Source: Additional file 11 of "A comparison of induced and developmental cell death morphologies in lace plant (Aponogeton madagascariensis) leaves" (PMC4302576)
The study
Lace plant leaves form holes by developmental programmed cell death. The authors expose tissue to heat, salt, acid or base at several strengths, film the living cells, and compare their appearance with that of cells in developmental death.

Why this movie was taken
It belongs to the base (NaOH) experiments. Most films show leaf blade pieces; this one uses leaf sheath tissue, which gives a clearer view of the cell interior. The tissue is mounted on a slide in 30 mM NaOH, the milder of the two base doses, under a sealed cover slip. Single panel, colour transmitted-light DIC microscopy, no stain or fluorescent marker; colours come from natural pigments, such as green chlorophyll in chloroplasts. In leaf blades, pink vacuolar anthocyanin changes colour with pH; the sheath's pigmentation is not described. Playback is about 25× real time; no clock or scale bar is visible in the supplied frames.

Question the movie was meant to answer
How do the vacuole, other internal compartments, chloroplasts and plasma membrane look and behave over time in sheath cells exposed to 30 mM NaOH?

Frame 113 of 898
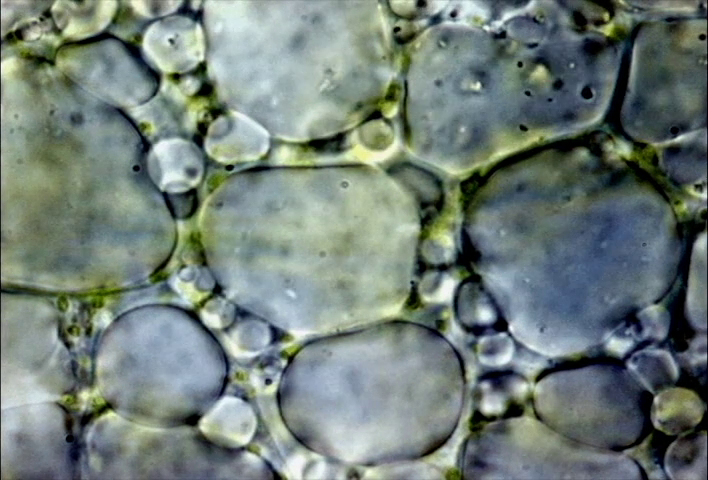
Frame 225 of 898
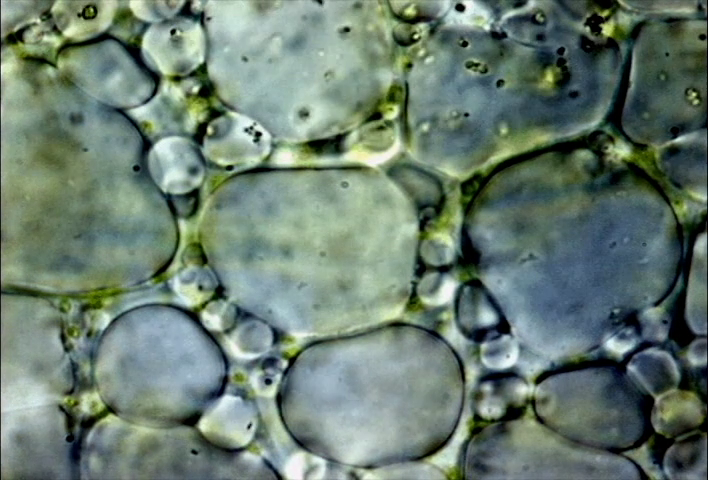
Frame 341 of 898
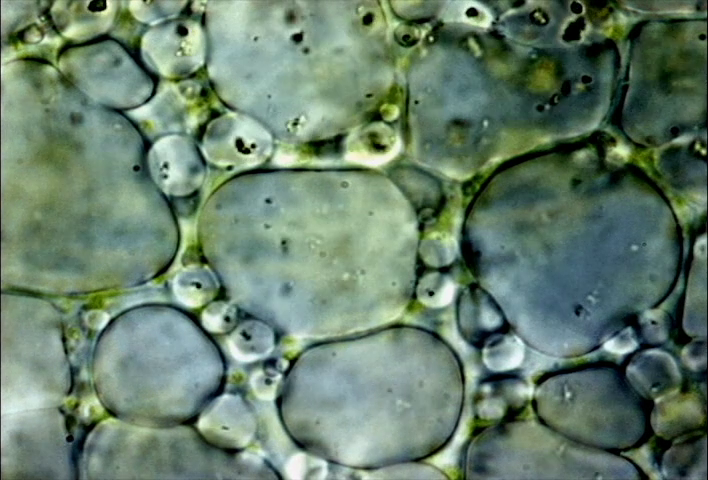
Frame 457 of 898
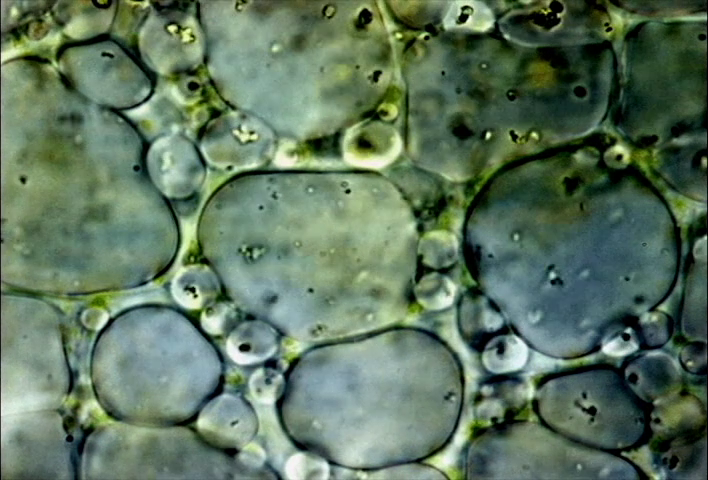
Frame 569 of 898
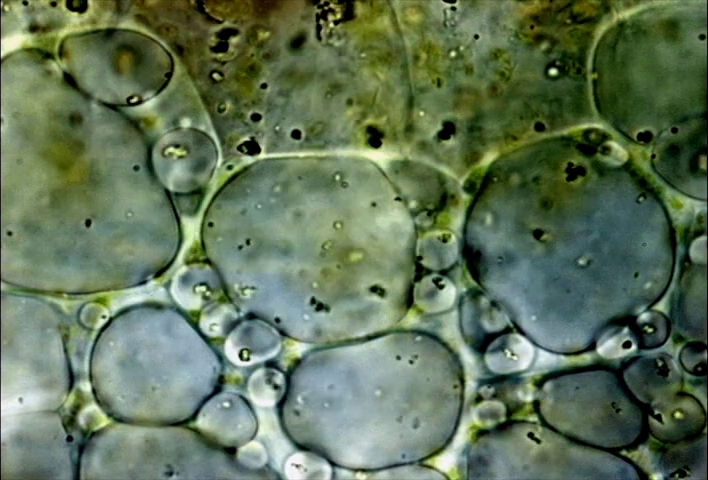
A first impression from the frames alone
First precipitation may act as a countdown to vacuole rupture. The frames show that each large vacuole gains its first clear grains long before its tonoplast fails, and early precipitators tend to rupture early. Read roughly from the sampled frames, the gap is a few hundred frames: upper-right grains by about 52-113 and collapse by about 551; right-hand cell about 281 and about 690; lower-right cluster about 341 and about 863; central cell about 307-333 and about 813. The top central cell is faster. Inference: the grains may report hydroxide entering the sap, and rupture may follow a fairly conserved period of membrane damage after entry. The central cell would then be late for its onset, so the residual lag could measure tonoplast resistance separately from alkali access.

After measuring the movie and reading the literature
Vacuole grains precede bursting, but not by fixed time
In lye-treated lace plant cells, all nine large vacuoles followed held moving grains before they burst and early ones tended to burst early, but the wait varied more than twofold, so the grains are not a fixed timer.

What could not be tested comes first: no vacuolar pH was measured, the grains' chemistry is unknown, onset was not scored blind, and there is one sheath film. The test that could be run, constancy of the lag, came out against the first reader's countdown.

When lace plant sheath tissue sits in dilute sodium hydroxide, grains gather in large vacuoles and later the vacuole membrane fails. I followed nine vacuoles with a measure that keeps only moving particles and fixed rupture frames by eye. In 9 of 9, grains precede rupture, and early ones tend to rupture early (rank correlation 0.83-0.88). But the wait ranges 2.3-2.5 fold, its spread (SD 131-144 frames) equals that of rupture times (132), and rupture moves about half a frame per frame of later onset. Onset plus a constant lag predicts rupture no better than the mean. The reader's four cells looked constant because short-lag lower and left vacuoles were omitted. Onset is blurred too: upper cells hold particles in frame 1, and untreated cells contain moving clumps, perhaps organelle aggregates like those described in dying cells.

Rupture runs roughly from the top of the field downward (rho 0.90), and position alone halves the prediction error (140 to 71 frames). An advancing alkali effect would do this, but that is inference. Results against my reading: onset with a free slope does nearly as well (82-91), adding onset to position helps slightly (60-66), pairing beats shuffling, and a rank link survives correction for position (0.76-0.81) although the linear one weakens (0.43-0.54). A cell-specific link is therefore open.

The other sodium hydroxide films help. In the strong dose, grains appear after the local colour shift in 8 of 8 regions (rho 0.98). In the two vacuoles viewed closely they enter from one side and clear while the membrane is still outlined. So grains plausibly report alkali arrival, the half of the interpretation that gains support; yet the colour belongs to underlying cells. In the mild-dose blade film, waits read by eye in three cells are about 50-130 frames, again unequal.

The paper already states that precipitates appear immediately before collapse and Figure 4 shows only start and end. What is left as new is the per-vacuole timing: in this sheath film the grains come well before 'immediately'. Four searches found no similar timing study.

Verdict: grains before rupture and shared order are seen; alkali reporting is plausible but untested; a fixed countdown, and with it a residual 'tonoplast resistance', is not supported.

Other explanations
1. Conserved damage period after alkali entry (first reader). For: rank correlation; pairing tighter than shuffled. Against: 2.3-2.5 fold lag range in 9 vacuoles, slope 0.5, no gain over the mean, uncensored lags still unequal. Left-censoring could hide earlier onsets, but that would only lengthen the already long lags of the top cells. Probability 0.08.
2. Grain onset carries cell-specific information with a non-constant lag. For: rank partial correlation 0.76-0.81; onset plus position 60-66 against 71. Against: n=9, one slide, not significant on a linear scale. Probability 0.25.
3. Early grains are ordinary vacuolar organelle aggregates. For: particles in frame 1, moving clumps in untreated cells, aggregates in Brownian motion described in PMC3466136. Against: later grains are dark, refractile and multiply. Probability that this contaminates onset in the top cells: 0.4.
4. Focus, sharpening or codec effect. Sharpness rises through the film and biases raw counts, but grains move and are plain by eye. 0.03.
5. Grains physically damage the tonoplast. Against: in 1 M they clear before the outline is lost in 2 of 2 vacuoles viewed closely, and some small sheath vesicles keep grains for hundreds of frames. 0.05.

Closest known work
Nearest: PMC4302576 (opened), the source: same films, reports precipitates before tonoplast collapse under NaOH and the pink to blue-green colour change; no per-cell timing, and says 'immediately'. PMC3466136 (opened in passages): developmental death in the same plant; organelle aggregates in Brownian motion in the vacuole, swelling, then tonoplast rupture; different stimulus, no precipitate timing. Listings only, not opened: PMC6271565, NaOH-ethanol precipitation of tannins from an extract, in vitro; PMC9862320, vacuolar processing enzymes and tonoplast rupture. Left as new: only the per-vacuole timing (onset order, unequal lags) and the transient grains in 1 M. Four searches found no such timing study; absence from this search is weak evidence.

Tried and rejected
Raw DoG particle counts: masks misplaced and static texture counted; replaced by the moving-grain measure. Low thresholds in a check put most onsets at frame 1 and give lag CV 0.15-0.18; there onset is nearly constant, so the lag just mirrors rupture time (rupture CV 0.18) and is no support for a countdown. The measure does find plain cases: lower-left and lower-central start at zero and rise as grains appear by eye. Colour/granularity timing in MOESM10 was unreliable where cytoplasm crossed the box; its grain-to-collapse waits were read by eye. MOESM12 regions were boxes, not whole cells; in low right and left top the granularity fell slowly or stayed raised, so clearing is not shown in all 8.

